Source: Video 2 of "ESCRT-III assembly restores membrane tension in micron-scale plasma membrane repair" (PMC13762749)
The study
The authors wound the epidermis (hyp7, a large multinucleated syncytium) of living young adult C. elegans by UV laser, needle puncture or ultrasound, and ask how the ESCRT-III membrane-remodelling machinery responds to plasma membrane wounds of different sizes.

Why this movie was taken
It is part of the basic description of one ESCRT-III protein, VPS-32 (the worm ortholog of CHMP4B), after a large wound; a companion movie shows a small one. The worm carries a single-copy Pvps-32-VPS-32::GFP transgene (green; shows where VPS-32 is). A Micropoint UV laser made a plasma membrane wound of about 10 µm. Worms were immobilised with levamisole on agarose pads. Single panel, spinning-disk confocal, one frame every 30 s; the printed clock (HH:mm:ss, time after wounding) runs from 00:00:00 to 01:00:00. Scale bar 10 µm. The wound is not marked in the two frames seen, and whether each frame is one plane or a projection is not stated.

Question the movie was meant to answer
Does the distribution of VPS-32::GFP change after a large laser wound, and if so where, when and for how long?

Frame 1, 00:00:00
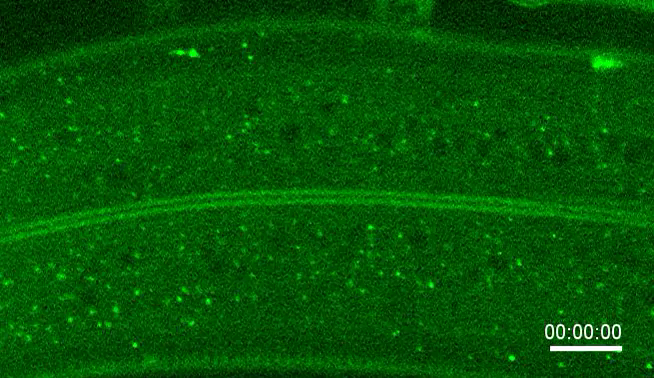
The tissue is hyp7, the syncytial skin of the adult worm: many nuclei share one cytoplasm beneath the collagen cuticle, so a hole in the apical membrane exposes the whole syncytium to ion influx and loss of contents. VPS-32 is an ESCRT-III subunit. In other systems its soluble monomers are held inactive in the cytosol, polymerise into membrane-bound filaments that constrict and cut membrane necks facing away from the cytosol, and are recycled by the ATPase VPS-4. Its routine work includes forming vesicles inside multivesicular endosomes. In cultured cells, ESCRT-III also gathers at small plasma membrane wounds and may shed the damaged patch; a 10 µm hole is probably too large for shedding alone, so this experiment asks whether and how VPS-32 responds there.

At time zero VPS-32 still looks unmobilised. A weak, even haze across the epidermis fits a soluble pool, and scattered submicron puncta are probably endosomes, though no endosomal marker confirms this. The paired lines along the body probably follow the lateral seam or its alae. No ring, patch or cluster of VPS-32 betrays the wound, so any recruitment has yet to become visible, and this frame serves as the baseline.

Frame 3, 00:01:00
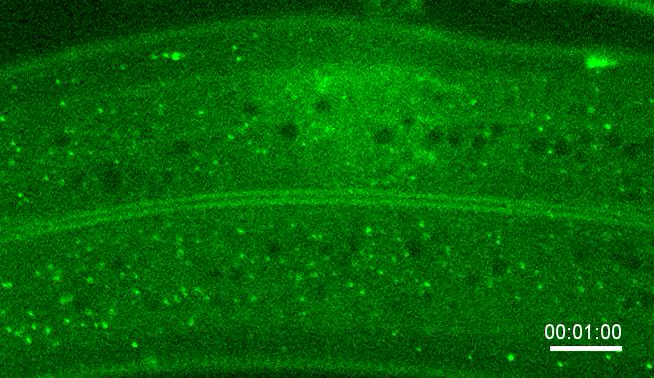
VPS-32 begins to build up in one side of the epidermis within the first minute, probably at and around the wound. A faint haze is present between the seam and the body margin by 30 s. By 1 min it is brighter and spans roughly 25-30 µm, wider than the 10 µm hole, with small clumps inside and towards its edges but no ring yet. The opposite side of the seam shows no comparable patch.

This is too fast for new synthesis, so VPS-32 is probably being drawn from the soluble pool. Calcium entering through the hole is a likely trigger: it spreads through hyp7 after wounding, and in cultured cells it recruits ESCRT-III through ALG-2 and ALIX. The haze alone does not show that filaments have formed. Local swelling or a focal shift could contribute, since round VPS-32-poor areas, probably organelles, also stand out more clearly, some well away from the haze.

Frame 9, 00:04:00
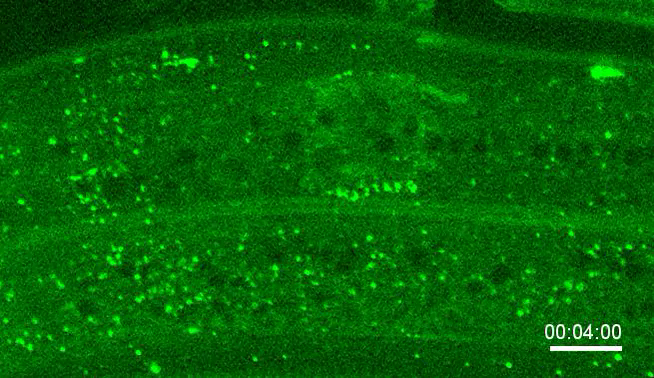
VPS-32 shifts from a diffuse pool to discrete assemblies, probably along the wound margin. By 1.5 min a row of puncta appears at the seam-facing edge of the earlier haze. It stays in place, brightening and thickening to about 12 µm long by 4 min, while the haze fades to a weakly outlined area roughly 16-18 µm across. The far edge gains only a short bright stretch and faint strands, so any ring is incomplete.

Fixed, growing puncta suggest local polymerisation on membrane, probably fed by soluble VPS-32, though bleaching could also dim the haze. Their fairly regular spacing, about 1-1.5 µm, may follow the cuticle annuli; this is a guess.

Puncta also become brighter and more numerous far from the wound, including across the seam. A spreading signal, perhaps calcium, may load VPS-32 onto endosomes throughout the syncytium. The blurring seam shows that focus drifted, which could explain some of the distant change but less easily the steadily growing row.

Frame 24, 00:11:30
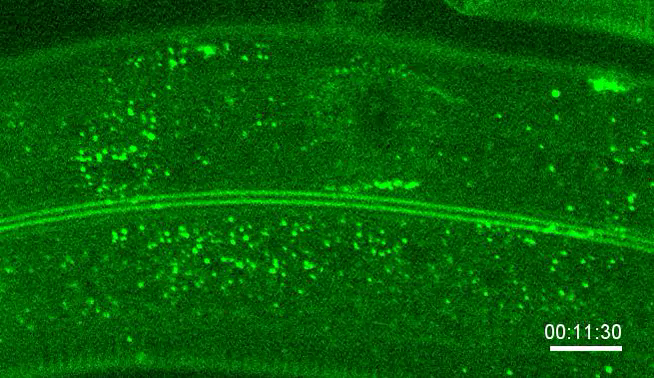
VPS-32 at the presumed wound margin moves from recruitment to consolidation and then partial loss. Between 4 and about 8 min, the separate puncta of the seam-facing row merge into a nearly continuous band that stays in place. By 11:30 the band is thinner: one half has faded to faint dots, leaving about 6 µm bright. VPS-4-driven filament disassembly or shedding of VPS-32-coated membrane could explain this, but neither is visible directly. The far edge holds only small puncta and a fading strand, so no closed ring has formed yet. The enclosed haze keeps weakening around a VPS-32-poor centre, which does not by itself show whether the membrane has resealed.

Away from the wound, puncta become about a third more numerous than at 4:00 and then hold stable positions, some in paired short rows about 1-1.5 µm apart, strengthening the guess that cuticle annuli organise them. Much of this rise comes before the seam sharpens around 6:30, and the puncta outlast it, so focal drift is a weak explanation and a response spreading through the syncytium is more likely. The refocus probably does contribute to the loss of dark organelles and deeper puncta.

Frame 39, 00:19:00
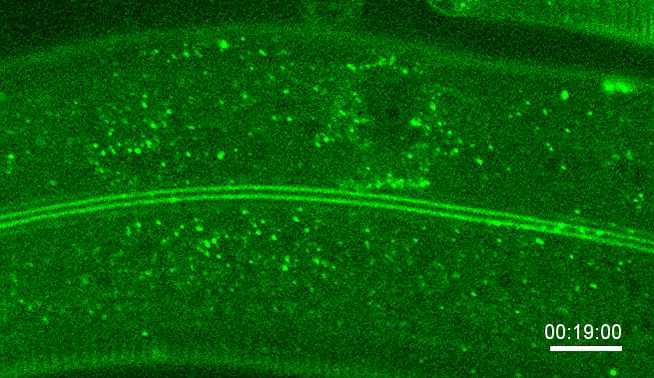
VPS-32 enters a second, slower phase of local assembly, now encircling the presumed wound. From about 15 min, puncta appear on the two previously sparse flanks of the VPS-32-poor centre, becoming distinct by 16:30 and more numerous by 19:00. Together with brighter far-edge puncta and the persisting seam-facing band, they form a broken ring about 13 by 16 µm, though gaps remain. This strengthens the case that the wound lies here.

Distant puncta fade gradually on both sides of the seam over the same interval. Bleaching or slight defocus could explain that loss, but not easily the simultaneous local gain. VPS-32 released elsewhere may be reused here, but no transfer is visible. The scattered flank puncta could be endosomes gathering for repair or new assemblies on damaged membrane; without a membrane marker, neither their identity nor resealing can be judged.

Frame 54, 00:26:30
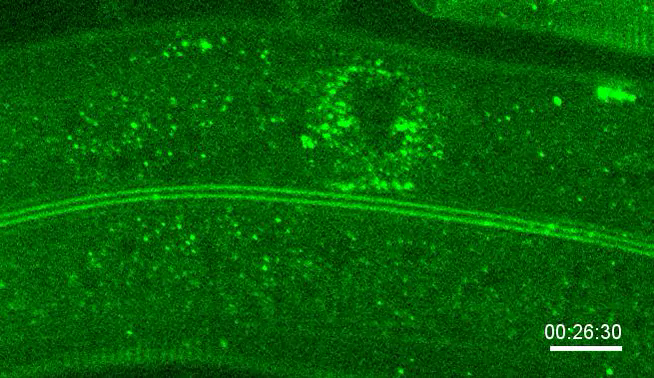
VPS-32 now assembles strongly around the presumed wound, joining the broken ring into a nearly continuous collar. The flank puncta brighten and multiply fastest between about 20 and 24 min, then change little. Recognisable clusters mostly thicken where they already lie, which favours local loading of VPS-32 over wholesale migration of labelled compartments, though unresolved vesicles could also arrive and cluster.

The flanks become zones up to about 7 µm wide, not a line, so VPS-32 probably marks many separate membranes, such as endosomes or damaged membrane, more than one filament ring at the lip. New puncta fill the seam-facing gap, shortening the VPS-32-poor centre from about 14 to 10 µm, but the flanks stay about 6 µm apart. This is infilling, not uniform contraction, and does not demonstrate wound closure.

Distant puncta show no comparable gain, so a general focus change cannot explain the collar and the late response is local.

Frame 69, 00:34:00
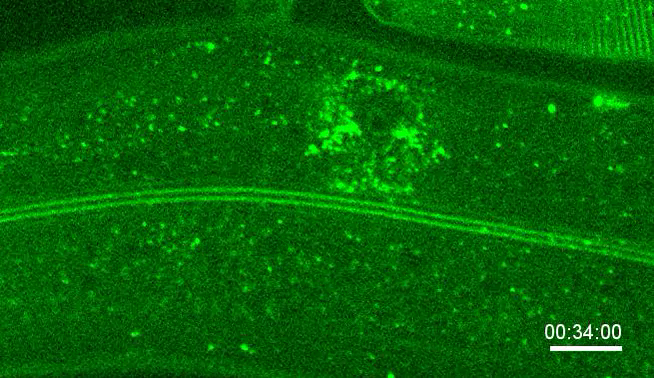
VPS-32 keeps accumulating slowly around the presumed wound while the assemblies within the collar reorganise. The strongly labelled area grows by about a quarter between 26:30 and 34:00. The seam stays equally sharp and a dense VPS-32 cluster near the body margin does not brighten, so this gain is probably real loading and not focus. The collar's outer span stays near 19 µm. On both flanks, neighbouring puncta become harder to separate, joining into dense, irregular clusters beside the VPS-32-poor centre. This could reflect clustering or fusion of VPS-32-bearing compartments, or further loading onto closely packed membrane; the movie cannot resolve which.

On the seam side, scattered puncta and short strands spread between the flanks and the early band, which looks fainter and more broken by 34:00. The centre remains open but narrows from about 8 to 7 µm, with the densest clusters about 4.5-5 µm apart. Its outer boundary does not draw in, so this looks like infilling and not a purse-string.

In cultured cells, ESCRT-III usually stays at small wounds for only minutes. Persistence here probably means prolonged membrane remodelling or clearance, with continuing turnover possible. The brief brightening of distant puncta near 29:00 coincides with seam blurring, so it probably reflects focus.

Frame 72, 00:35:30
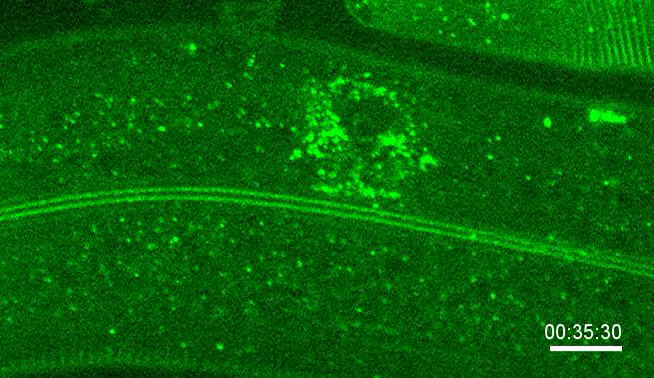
VPS-32 stays concentrated around the presumed wound, with little net change over these 90 s. The body shifts and tilts slightly by about 35:00, probably from residual movement under levamisole, and carries the collar, seam and distant puncta along together. Recognisable clusters keep their arrangement through this shift, so the VPS-32-bearing membranes are probably held in place, perhaps by the cortex or by one another, and are not drifting freely in the syncytial cytoplasm. Subunits could still exchange within each cluster without being seen.

The VPS-32-poor centre keeps its size, with the densest flank clusters still about 4.5 µm apart, so there is no sign of contraction.

The seam-facing row is again a distinct, nearly continuous line about 12 µm long, and the far-edge arc is also crisper. The fading of the early band noted at 34:00 was therefore probably partly a focus effect, and VPS-32 has not been largely lost there.

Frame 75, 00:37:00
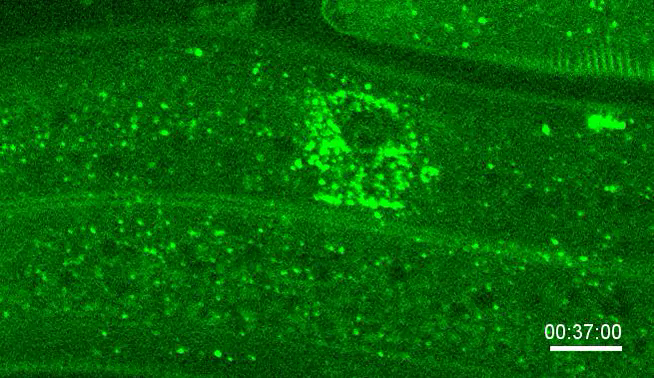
VPS-32 remains concentrated around the presumed wound, and this interval mainly shows how its assemblies are arranged in depth. By 37:00 the seam lines blur, the annuli of the neighbouring worm fade, and dark organelles and distant puncta stand out. The optical plane has therefore probably moved below the cuticle, so the brighter collar cannot be read as new recruitment.

The seam-facing band and flank clusters are crisper at this level, and many separate puncta appear between them. VPS-32 therefore probably extends from the apical surface into the underlying cytoplasm. That fits endosomes or internalised damaged membrane better than a single ring at the lip, although some local loading cannot be excluded. The spread of seam-side puncta at 34:00 came while the seam was still sharp, so it was probably real and is now seen more fully.

Toward the far edge, a VPS-32-poor area about 6-8 µm across persists, and the densest flank clusters remain about 4 µm apart. A faint strand between them may separate this area from the puncta-filled seam side, but does not show resealing.

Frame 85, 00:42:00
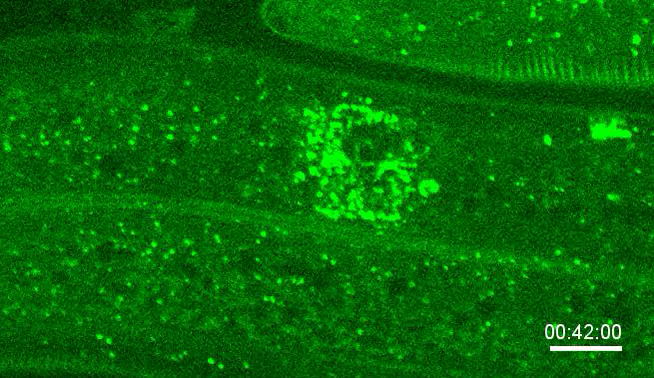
VPS-32 stays concentrated around the presumed wound at 42 min while its assemblies slowly remodel. The labelled area grows by roughly a sixth, but a dense VPS-32 cluster near the body margin, present since time zero, grows about as much. A deeper optical section therefore explains the rise at least as well as new recruitment. The collar still spans about 20 µm and the VPS-32-poor area remains about 6-8 µm across, so there is still no sign of contraction.

Just outside one flank, a loose group of puncta gradually becomes a compact, rounded body about 2.5-3 µm wide, and seam-side puncta join into short curved chains. VPS-32-bearing endosomes or damaged-membrane compartments are probably clustering or fusing, although individual vesicles cannot be resolved.

The thin strand between the flank clusters persists as the seam sharpens near 38:30 and blurs again, so it is probably a real VPS-32-bearing membrane or fold and not a passing focus effect. Many seam-side puncta also remain visible when the seam is sharp, so they are not all deep. A faint curved outline inside the VPS-32-poor area, clearest around 40:30-41:00, might be an enclosed organelle or membrane, but it does not show resealing.

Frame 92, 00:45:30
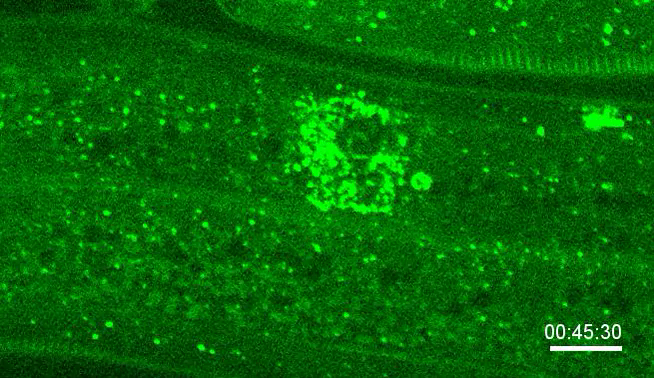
VPS-32 levels off around the presumed wound, and one of its compartments becomes better defined. The collar's signal rises slightly until about 44:00 and then holds steady. The compact body just outside the flank changes from a lumpy cluster at 42:00 to a smoother, rounded structure about 2.5-3 µm wide, with a small VPS-32-poor core by 45:00-45:30. VPS-32 may coat the limiting membrane of one enlarged endosome or vacuole, formed by fusion or macropinocytosis; small VPS-32-bearing vesicles packed around another organelle would look similar. This weakens the idea of a solid aggregate, although no fusion or uptake is seen.

On the opposite flank, puncta become harder to separate. The seam blurs from about 44:00 as dark organelles appear, so a deeper focus could account for some of this apparent clustering.

The collar's span and the VPS-32-poor area, still about 6-7 µm across, show no clear contraction. The thin strand nearly bridging the flank clusters persists through this focus change, supporting a stable VPS-32-bearing structure, but it does not establish resealing.

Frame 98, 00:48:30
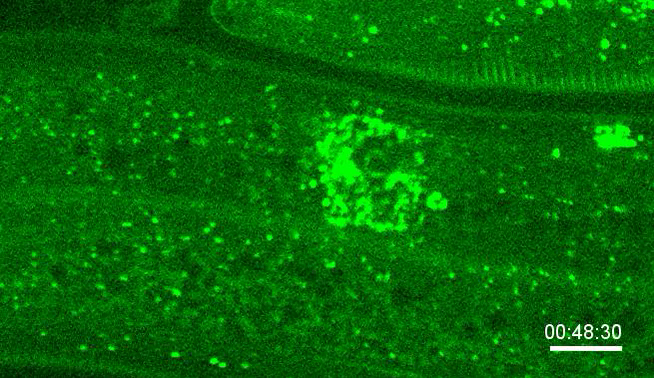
VPS-32 keeps its plateau around the presumed wound, while the compact body beside the flank resolves into a hollow compartment. From 46:00 to 48:00 this body, about 3 µm wide, shows a bright rim around a persistent VPS-32-poor core. That strengthens the case for VPS-32 on or around one enlarged endosome or vacuole, although a ring of small vesicles packed around an unlabelled organelle remains possible.

Inside the main VPS-32-poor area, the faint curved outline is clearer between about 46:30 and 48:00, making an internal membrane or organelle more likely than noise. It does not show resealing: the area stays about 6-7 µm across and the densest flank clusters about 4 µm apart.

At 48:30 the flank clusters abruptly look more fused and the hollow body notched. Both worms shift together in that frame, so sample drift with a change of optical plane probably explains this better than sudden membrane fusion.

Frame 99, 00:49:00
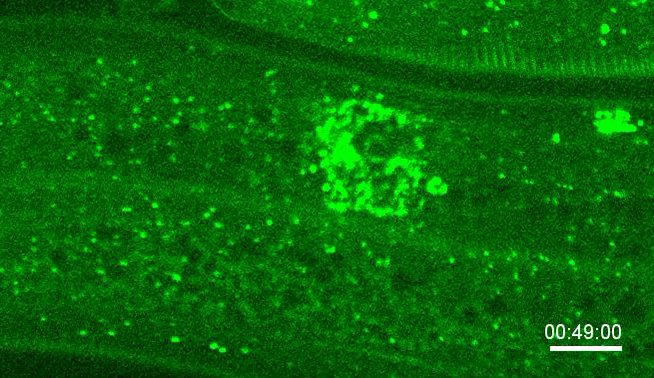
VPS-32 does not visibly redistribute over these 30 s, and the plateau around the presumed wound continues. The collar, the hollow body beside the flank, the distant puncta and the neighbouring worm all move together by about 2 µm, so the sample or pad drifted and hyp7 did not contract. Within the collar, individual clusters keep their spacing through this shift. The VPS-32-bearing membranes therefore still behave as a positionally stable assembly, although subunits could exchange within it unseen.

The denser flank clusters and the notched hollow body both persist from 48:30, so that appearance was not a single-frame motion blur. A lasting change of optical plane remains likelier than fusion, because the change began abruptly with the drift. The hollow body keeps its VPS-32-poor core, and the faint curved outline remains inside the main VPS-32-poor area, which does not shrink. Neither shows whether the plasma membrane has resealed.

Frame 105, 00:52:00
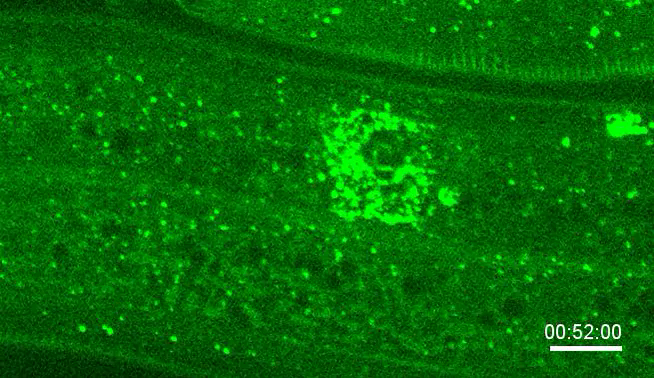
VPS-32 stays on its plateau around the presumed wound, with no clear net gain or loss. The solid-looking flank cluster breaks back into separate puncta by 49:30 and remains granular, supporting the view that its fused appearance reflected a change of optical plane and not membrane fusion.

The curved outline inside the VPS-32-poor area now reads as a faint, incomplete ring about 3.5-4 µm across, visible in successive frames. VPS-32 is probably sparse on the boundary of an enclosed organelle, vacuole or membrane fold, though cytoplasm squeezed around an unlabelled body could look similar. Beside it, the strand between the flank clusters appears doubled from about 51:00, perhaps two membranes or a fold. The VPS-32-poor area remains about 6-7 µm across, so neither feature demonstrates resealing.

The hollow body outside the flank loses its distinct core from about 50:30 and looks lumpy. It may be filling or collapsing, but dark organelles sharpen elsewhere by 52:00, so a deeper section through it is at least as likely.

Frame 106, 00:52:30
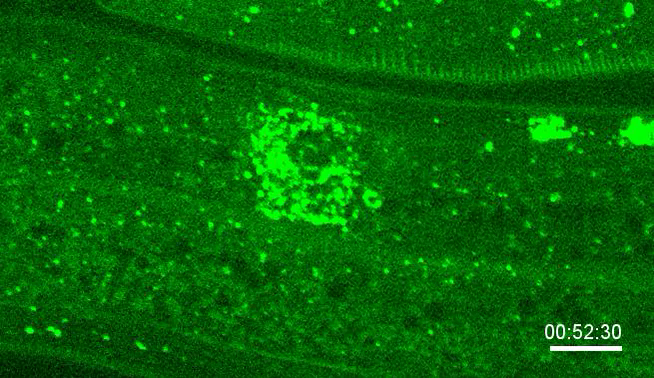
VPS-32 stays on its plateau around the presumed wound, and its compartments keep their arrangement as the whole field moves by about 10 µm. The neighbouring worm moves by about the same amount, so the sample or stage shifted and hyp7 did not contract or flow. The collar, the VPS-32-poor area (still about 6-7 µm across) and the short doubled strand between the flank clusters all survive, so these VPS-32-bearing membranes remain positionally stable.

The body beside the flank again shows a crisp VPS-32 rim, slightly notched, around a VPS-32-poor core. The suggestion at 52:00 that it might be filling or collapsing is therefore weakened: its lumpy look was probably a different optical section through a persistent enlarged endosome or vacuole, or a ring of small vesicles.

Two dense VPS-32-positive clusters lie roughly 33 and 45 µm from the collar, near the body margin. The farther one comes into view with the shift, so it is not evidence of new recruitment; their identity is unknown.

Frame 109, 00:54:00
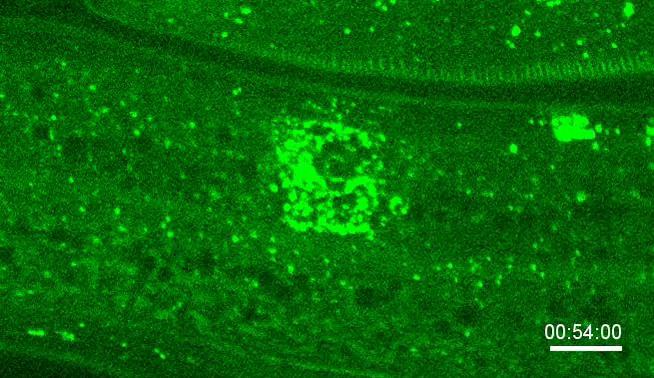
VPS-32 stays concentrated around the presumed wound. The labelled area rises slightly, but the dense cluster near the body margin brightens in step, so a changed optical section is a sufficient explanation. The wounded worm slides nearly 4 µm along its axis over these 90 s while the neighbouring worm stays almost in place, so this is movement of the animal itself, probably residual muscle activity or body relaxation, and not a stage shift. The collar and the cluster near the body margin travel together, and the collar's pattern survives, so its VPS-32-bearing membranes are still held firmly in place.

On the seam side of the strand between the flank clusters, VPS-32 now outlines a second, VPS-32-poor pocket about 2-3 µm wide, clear from 53:00 onward. This may be another enlarged endosome, a membrane fold or cytoplasm between packed vesicles; a changed section could have exposed it.

The hollow body looks closed at 53:30 but beaded at 54:00, so a ring of small vesicles remains as plausible as one coated vacuole. The main VPS-32-poor area stays about 6-7 µm across, with no sign of contraction.

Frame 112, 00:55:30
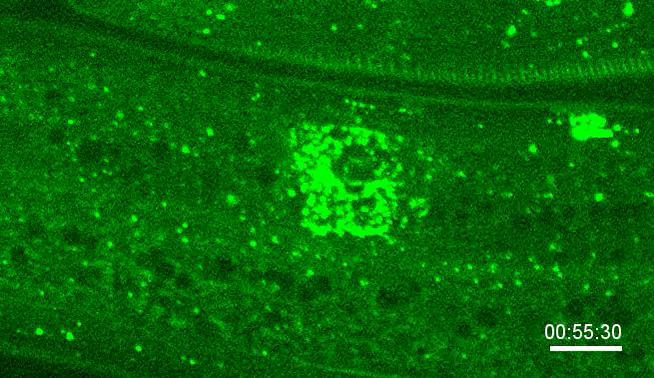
VPS-32 stays concentrated around the presumed wound while the wounded worm slides almost 3 µm further along its axis. The labelled area rises by about a twentieth, but the dense cluster near the body margin brightens similarly, so this does not show new recruitment. The collar, its seam-side pocket and that cluster travel together, so these VPS-32-bearing membranes are still held in place.

The clearest local change is in the body beside the flank. VPS-32 outlines a hollow ring there at 54:30, but by 55:00 the ring opens, and by 55:30 it is dimmer and reads as a few separate puncta. This favours a group of small vesicles over one continuously coated vacuole. It dims while the collar brightens, so VPS-32 may be leaving it. However, dark organelles become sharper elsewhere, so a deeper section could also take a shallow body out of focus and make the flanks look denser.

Just beyond the far edge, four VPS-32 puncta resolve into a row about 1.2 µm apart, consistent with the guess that annuli organise some assemblies. The main VPS-32-poor area remains about 6-7 µm across, without contraction.

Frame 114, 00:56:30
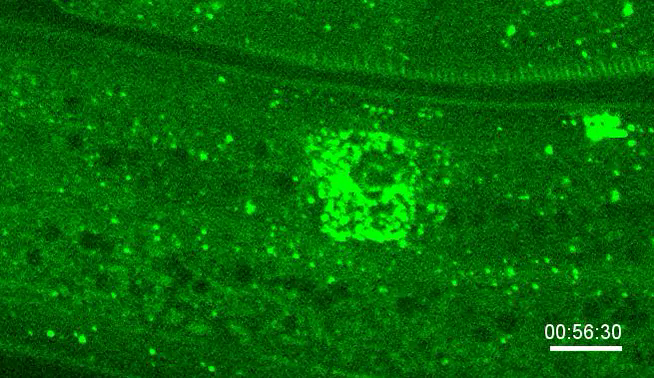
VPS-32 stays concentrated around the presumed wound, with little net change over this minute. The wounded worm slides another 2.5 µm along its axis, mostly after 56:00, and tilts slightly while the neighbouring worm stays put. The collar keeps its pattern through this, so its VPS-32-bearing membranes remain firmly held in place.

Along the flank nearest the hollow body's former site, VPS-32 puncta line up in a fine, nearly straight row about 8-10 µm long, running around the body's circumference, as annuli do. The four-punctum row beyond the far edge also persists. Both fit the guess that annuli or the underlying cortex guide some assemblies, although the flank row may only have been exposed by a changed section.

The body beside the flank keeps dimming and still reads as separate puncta, modestly favouring a vesicle group. On the opposite flank, VPS-32 now outlines a small ring about 2 µm across, clear by 56:00, which may be an enlarged endosome or a rosette of vesicles. The main VPS-32-poor area remains about 6-7 µm across, with its faint inner outline, so neither contraction nor resealing is evident.

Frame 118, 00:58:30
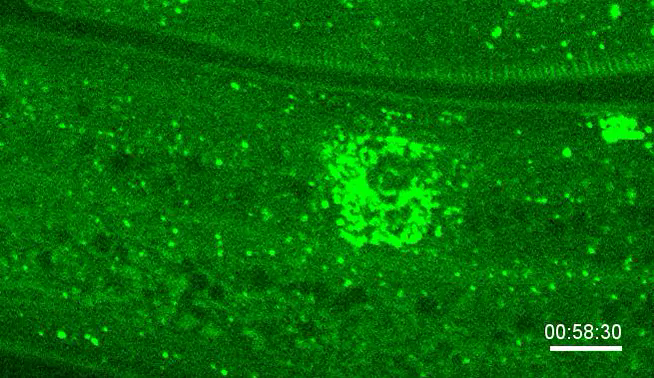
VPS-32 stays concentrated around the presumed wound, with no clear net gain or loss. The wounded worm slides about 2 µm, mostly between 57:00 and 58:00, and the collar travels with the body-margin cluster. The neighbouring worm stays put until 58:30, then moves the other way, so the animals are moving independently.

In the flank opposite the former hollow body, VPS-32 keeps outlining the small ring about 2 µm across, which is crispest at 57:30-58:30. Its persistence over several frames and through the slide makes a chance overlap of puncta less likely. It may be another enlarged endosome or a rosette of vesicles, but a changed section could have sharpened it, since the collar also looks more granular by 58:30.

The fine flank row noted at 56:30 breaks up by 57:30, so it was not a lasting annulus-guided assembly and supports that idea less than I suggested; the four-punctum row does persist. The main VPS-32-poor area remains about 6 µm across with its faint inner outline, so contraction and resealing remain undemonstrated.

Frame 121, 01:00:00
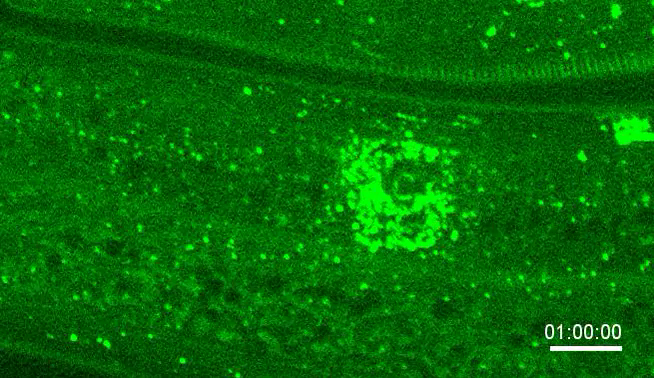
VPS-32 ends the hour still concentrated around the presumed wound, steady since about 56:00. The labelled collar is now more than twice as extensive as at 26:30. However, a dense cluster near the body margin, present from time zero, has doubled since about 36 min too, so only the gain before then is secure. This movie therefore captures an early recruitment, a slower local build-up from about 15 min and persistence, but not the end of the response. Persistence probably reflects prolonged remodelling or clearance. In another worm of this study, bleached VPS-32 at a large wound recovers about half its lost signal within 2 min at 1 h, so a frozen aggregate is unlikely.

The worm slides about 2 µm further, and the collar again keeps its pattern. The small flank ring thickens by 59:30 and looks beaded by the end, so a vesicle rosette remains as likely as a coated vacuole, while the former hollow body has lost more than half its peak signal. The four-punctum row beyond the far edge now reads as a short strand along the body axis, crossing the annuli, which weakens my annulus-spacing idea.

The VPS-32-poor area is about 5-6 µm across, with a C-shaped inner outline. VPS-32 persistence shows neither an open nor a resealed wound; that needs a membrane or permeability marker.

